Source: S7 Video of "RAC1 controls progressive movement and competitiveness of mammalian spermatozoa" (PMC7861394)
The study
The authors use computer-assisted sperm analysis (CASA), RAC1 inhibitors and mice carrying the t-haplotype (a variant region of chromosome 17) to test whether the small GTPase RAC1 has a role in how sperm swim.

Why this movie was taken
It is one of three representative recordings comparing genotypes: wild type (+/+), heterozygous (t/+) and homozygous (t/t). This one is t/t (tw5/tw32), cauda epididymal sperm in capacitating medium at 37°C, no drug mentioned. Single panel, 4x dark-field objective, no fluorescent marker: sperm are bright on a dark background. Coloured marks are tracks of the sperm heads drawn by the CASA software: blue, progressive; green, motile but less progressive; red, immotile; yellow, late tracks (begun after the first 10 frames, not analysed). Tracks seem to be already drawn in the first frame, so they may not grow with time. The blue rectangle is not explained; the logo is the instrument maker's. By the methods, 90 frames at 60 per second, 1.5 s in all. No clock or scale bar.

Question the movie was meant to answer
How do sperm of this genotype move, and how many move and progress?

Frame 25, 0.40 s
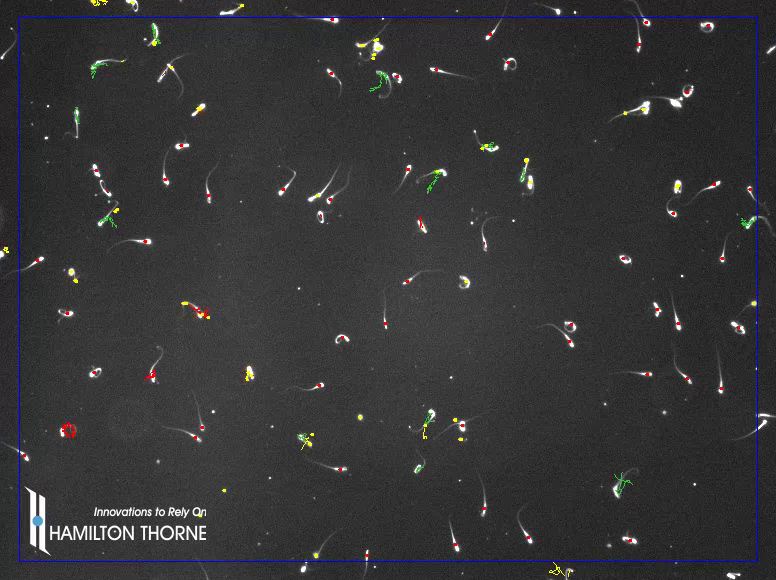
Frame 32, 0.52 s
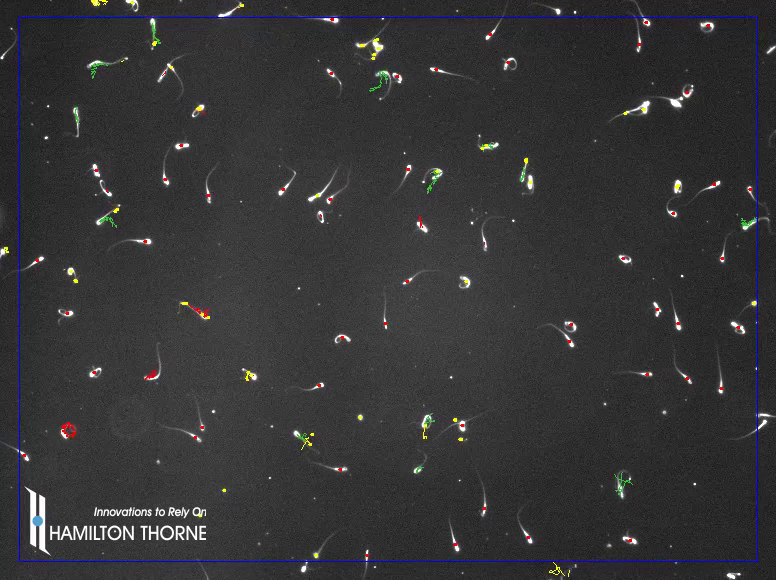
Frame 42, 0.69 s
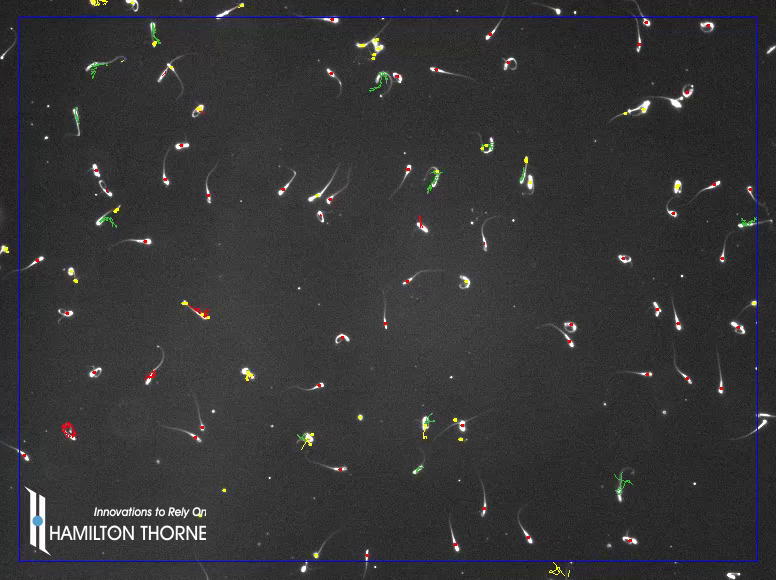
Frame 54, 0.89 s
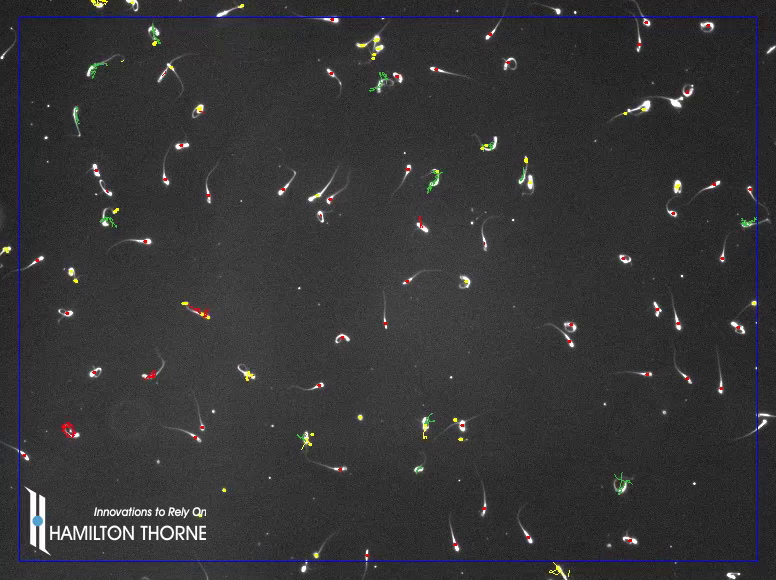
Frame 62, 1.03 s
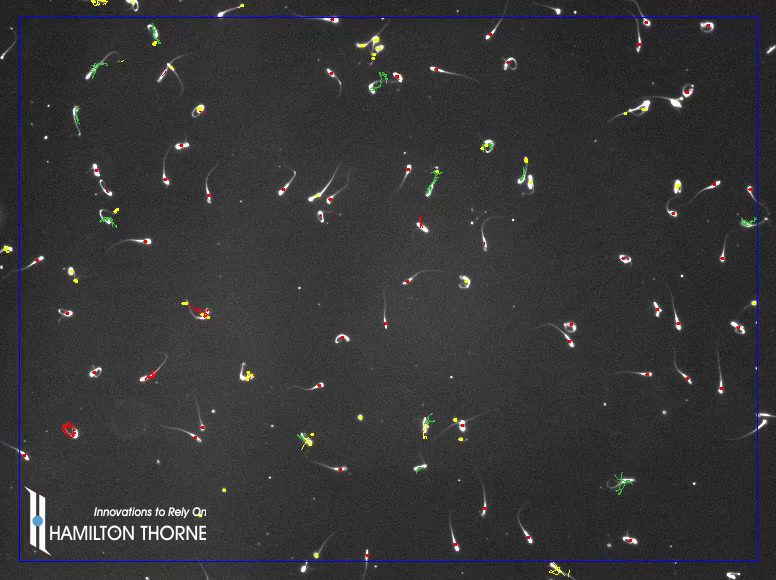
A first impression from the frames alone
Several beaters stop while folded within 1.5 s, too often for permanent arrest to be the usual outcome. Seen: four beaters become compact and nearly still (from about 0.40-0.45, 0.42, 0.57 and 1.28 s), and one reopens near 1.08 s. Two other cells go from a quiet or compact phase to clear bending late in the movie. Inference: if arrests at this rate among so few beaters were permanent, beating cells would be largely gone within several seconds. Stops are therefore probably often reversible, or the recording caught a decline triggered by loading or light. Some looped cells scored immotile may be paused, not dead, so the motile fraction in a 1.5 s clip would be a duty cycle as much as a count. From other work, t-haplotype sperm can show chronically curved 'curlicue' flagella, so arrest in a bend has a precedent. Intermittent entry and exit is the part worth testing.

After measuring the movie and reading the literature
Some beating sperm freeze folded, sometimes restart
In a 1.5-second clip of sperm from sterile t/t mice, 3 of about 22 cells beating in place folded up and went still, 2 of those 3 also opened again from a still fold, and a normal (wild-type) sperm did the same, so the behaviour is real but not shown to be special to this genotype.

First, what is missing or negative. The decisive tests, recordings of many seconds, a viability dye and varied light, cannot be run on a 1.5 s clip, and there is only one t/t movie. The genotype test came out null: 3 folded holds in 24 active masks versus 1 in 29 in wild type (p=0.32). Because wild type has fewer cells beating in place, the fairer comparison, 3 of 22 versus 1 of about 11, also gives no excess.

What is seen: 3 of 22 local beaters in the t/t movie fold tightly and become still. One, below centre, holds for about 0.4 s and then reopens. One starts the clip folded and still, opens, refolds at about 0.45 s and stays still; the first reader missed its opening hold. The third stays folded apart from small twitches. A fourth claimed stop covers only the last six or so frames and is not established. Neither claimed waker is a clear start from stillness. Two of three holders thus leave a still fold, and two of three are still folded at the end. The beating population is flat, 24 to 23 blobs. The holds are not copied video blocks, although compression could conceal fine vibration.

The strongest control works both for and against the finding. A wild-type cell in S5 folds, is still for about 16 frames, beats, and becomes compact and nearly still again. This confirms that folding arrest can reverse, and shows that it is not exclusive to t/t.

'Immotile but paused' is directly shown for one red-scored cell. Compact static cells twitch in 5 of 18 cases versus 1 of 26 elongated ones (p=0.034), but a slightly different cut-off gives p=0.11 and one of the five is that same cell; several loops never move. The argument that stops are too frequent to be permanent extrapolates from three or four events and is not proven.

The best account is a reversible stall at strong bend, with tail adhesion the main surviving rival. The mechanism, including any role of RAC1, is untested. The nearest paper opened, on Cfap97d1 knockout mice, already reports frequent stalling in a bent position; what remains is seeing stop and restart in two t/t cells and one wild-type cell.

The source paper reports low t/t motility, rapid immotility and population kinematics, with no mention of pausing in what I read.

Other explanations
1) Permanent run-down, as in the paper's 'become immotile very quickly'. FOR: 199,109 and the second hold of 421,225 do not end in the clip. AGAINST: two exits, flat beater count, 30.2% still motile at 30 min. About 0.15 as the main account; untested beyond 1.5 s.
2) Adhesion of the folded tail to head or glass, with abrupt release. FOR: cells hardly translate; also possible in +/+. AGAINST: gradual decay in 199,109. Not excluded; about 0.15.
3) Light- or loading-triggered decline. AGAINST: flat count; 421,225 already folded in frame 1. FOR: cannot be excluded without longer recordings. About 0.03.
4) Rolling end-on or out of focus. AGAINST: loop visible and motion about 0 for 25 to 60 frames. About 0.01.
5) Codec artefact. AGAINST: most pixels change every frame. FOR: noise is suppressed around all cells, so fine movement may be lost. About 0.01 for the large stops.

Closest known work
PMC7444823 (opened by keyword) is nearest: Cfap97d1-knockout mouse sperm show 'frequent stalling in the anti-hook position' (59.3% vs 29.6% of control cells predisposed to anti-hook); it cites Ttll9-/- sperm with 'a stall in beating'. Same: mouse flagellum stalls while bent, also some bias in controls. Differs: other genes, tethered cells, high-speed imaging, bend direction known. Left as new: stop and restart seen in individual t/t sperm (2 cells) and one +/+ sperm in existing CASA clips.
PMC9508062 (opened by keyword): t/+ motility deficits, cites Olds-Clarke on flagellar function and premature hyperactivation; no stall or restart in the passages returned.
PMC10063217 (opened by keyword): waveform model; no match for arrest, pause, curlicue or quiescence.
PMC6394906, PMC3305403, PMC7124965 (not opened; search results): t-complex genetics.
The 'curlicue' papers were not found in the open archive, so prior description of reversible folding in t sperm is unverified.

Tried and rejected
Static-patch detector: control hits on viewing were swimmers arriving, clumps, drifting dead cells or edge cells; not used as rates. Whole-cell quiet detector: recovers the three clear t/t holds, but misses the +/+ hold (a swimmer shares its mask) and the 6-frame opening hold of 421,225; it also flags an edge cell at 8,258 in the main movie, not counted. It therefore undercounts, possibly more in movies with swimmers. First looped-versus-straight comparison was biased by choosing loops from an activity ranking; the shape census gave a weaker, threshold-dependent effect. Debris boxes 410,235 and 205,15 held moving neighbours and were discarded. Genotype comparison 3/24 vs 1/29: p=0.32. Tests that could not be run: viability, light level, recordings longer than 1.5 s, a second t/t field.

